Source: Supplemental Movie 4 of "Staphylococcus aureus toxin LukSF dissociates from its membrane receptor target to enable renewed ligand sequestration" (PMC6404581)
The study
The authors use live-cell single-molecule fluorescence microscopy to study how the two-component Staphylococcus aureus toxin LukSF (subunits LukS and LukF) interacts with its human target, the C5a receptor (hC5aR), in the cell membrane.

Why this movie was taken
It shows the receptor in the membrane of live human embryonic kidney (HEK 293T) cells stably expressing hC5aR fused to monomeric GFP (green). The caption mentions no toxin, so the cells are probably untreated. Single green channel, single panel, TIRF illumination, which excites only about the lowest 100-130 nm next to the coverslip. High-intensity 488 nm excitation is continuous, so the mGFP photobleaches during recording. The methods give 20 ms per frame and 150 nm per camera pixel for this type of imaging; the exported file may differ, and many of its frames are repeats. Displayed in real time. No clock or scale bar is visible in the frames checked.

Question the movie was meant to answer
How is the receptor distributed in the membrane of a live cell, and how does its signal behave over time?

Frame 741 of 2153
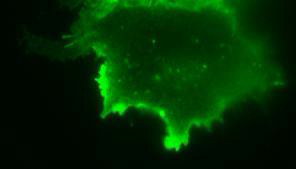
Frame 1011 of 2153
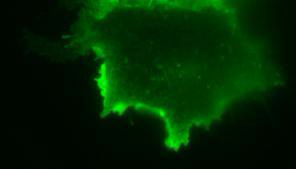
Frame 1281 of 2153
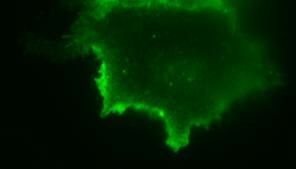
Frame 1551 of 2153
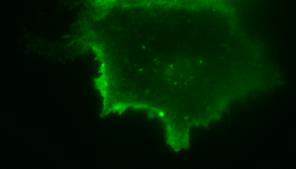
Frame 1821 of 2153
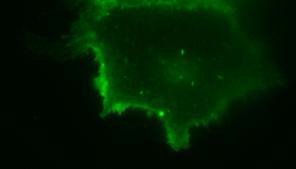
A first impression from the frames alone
Carriers that start near the edge are bright although the surface pool they should come from is already bleached. In the frames, bright puncta still enter near the margin opposite the protrusion and run inward late in the movie (near 1365-1461, 1669-1741 and 1989-2021), when the local ventral mGFP is heavily depleted. TIRF bleaches ventral membrane preferentially, so an endosome budded from that membrane should be dim. By inference, these carriers draw receptor from a spared pool: dorsal or side membrane (for example macropinocytosis or ruffle uptake), or intracellular membrane that becomes visible only when it nears the glass. That would indicate dorsal-to-centre receptor trafficking, with dim ventral endocytic carriers going unseen. High local receptor packing in a vesicle could also give this brightness.

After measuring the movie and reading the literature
Bright receptor vesicles sharpen as they move inward
In one cell, 13 spots carrying the C5a receptor ran inward while the membrane signal on the cell's underside faded to about a quarter; the two brightest late ones first appeared blurred and then sharpened, which fits vesicles rising from deeper in the cell, but their origin was not tested.

What cannot be tested comes first: the movie has no depth channel, no marker and no surface-only label, and there is no toxin-free green movie at this laser power. Where the receptor in these carriers came from is therefore not shown.

The observation is real. Directed inward tracks are present at all three named late times and earlier, in one cell. Ventral signal is down to 35% at frame 1361 and 28% at frame 2001. Across 13 inward runs brightness shows no decline (rho +0.24, p = 0.44), but the sample is small, visible-only and biased against dim early runs. Only 2 of the 3 named late runs are bright; 10 of 13 inward runs are dim.

The two bright late runs are informative. Run C enters as a blur and sharpens, its peak tripling while its total light does not rise; run A blurs and sharpens repeatedly. Synthetic sharp spots placed at the same positions stay sharp, and spots smeared along the travel axis stay sharp across it. So the blur is in the data, and passage through focus is the simplest reading. It does not generalise: 6 of 13 inward runs sharpen by more than 0.3 px, 6 do not change by that much, and 1 broadens.

Were these two carriers spared from bleaching? Probably. Run C fades by more than half in about 130 frames at constant width, and late persistent foci fade with a median constant of 163 frames. Against this, some foci may have left rather than bleached, and the paper's own figure of about 20 s would be near 1000 frames if each is 20 ms, a weaker argument.

The step to dorsal or ruffle membrane is unsupported. Six of six outward runs from near the centre are about as bright as the bright inward ones, so an intracellular pool in two-way exchange is enough, and no ruffle or ring is seen. Ventral budding with dense packing remains open for the dim majority.

A correction to the setting: the labelled-toxin movie shows the same cell, with red recorded after green, so this cell was probably toxin-treated and toxin-driven uptake cannot be excluded.

The parts of the paper read describe foci as membrane clusters, mobile ones diffusing normally; Supplemental Figs 4-6, now viewed, show widths, decay and MSD without a directed class. The nearest known work opened is C5aR and leukotoxin retrograde transport, with bleaching to reveal incoming vesicles also known. What remains is a caution: in this cell, some foci that look like membrane clusters behave like moving vesicles.

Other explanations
1. Dorsal or side-membrane uptake (ruffles, macropinocytosis), about 15%. For: A and C start beside the bright margin, blurred. Against: no ruffle, cup or ring resolved; outward carriers from the centre are equally bright; the blur of A reverses repeatedly, unlike a shrinking macropinosome. Needs surface-only label; not available.
2. Budding from ventral membrane with dense packing, about 15% for A and C, and at least as likely as any other source for the 10 of 13 dim runs. For: the ventral pool keeps 26-35%, so a few-fold concentration suffices; 7 of 13 inward runs do not sharpen by more than 0.3 px. Against for A and C: they do not begin in focus.
3. Motion smear, edge gradient or codec, under 5% for A and C after the injection control. The control did not pass through the movie codec.
4. Detection bias as bleaching lowers the floor: present. Explains why dim runs appear later and weakens the no-decline result, but not the absolute brightness of C.
5. Toxin-driven receptor uptake, not exclusive of the above, about 15% as a contributor. The cell probably carries toxin. Green-red spot coincidence was 1 pair against a shifted mean of 0.3-0.4, channels recorded at different times, no positive control: uninformative.

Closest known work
Nearest opened: PMC5308273 (passages): leukotoxins and phosphorylated C5aR are internalised and follow retrograde transport in neutrophils. Same receptor, related toxins; differs in immunolabelled confocal images without live runs. What is left as new: live, fast, two-way receptor-carrier runs in one HEK cell under bleaching TIRF, two of them rising into focus.
PMC12177357 (passages): FP-receptor signal saturates, so a bleached region is used to see incoming receptor vesicles. Same principle; AMPA receptors in neurites.
PMC9035719 (passages): 3D tracking of microtubule-directed endocytic cargo. Same kind of movement; nanoparticle cargo.
Abstract only: PMC3423385 (GLUT4 vesicles and microtubules by TIRF); PMC4636388 (GFP-MARCO macropinocytosis); PMC11647504 (C5aR1 trafficking and Norbin).

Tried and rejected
Automatic linking mixed rim speckle with carriers and missed inward runs. Three-frame widths were confounded by motion and replaced by single-frame fits. The brightest-spot envelope against ventral signal was non-monotonic (0.65, 0.35, 0.95) and not used. Sharpening as a general property of inward runs was tested and failed (6 of 13). In a check the injection printout has shifted column labels (its "sx" is sy, its "sy" is background), so a check replaces it. A check was a syntax error. Movie 5 search had no positive control.

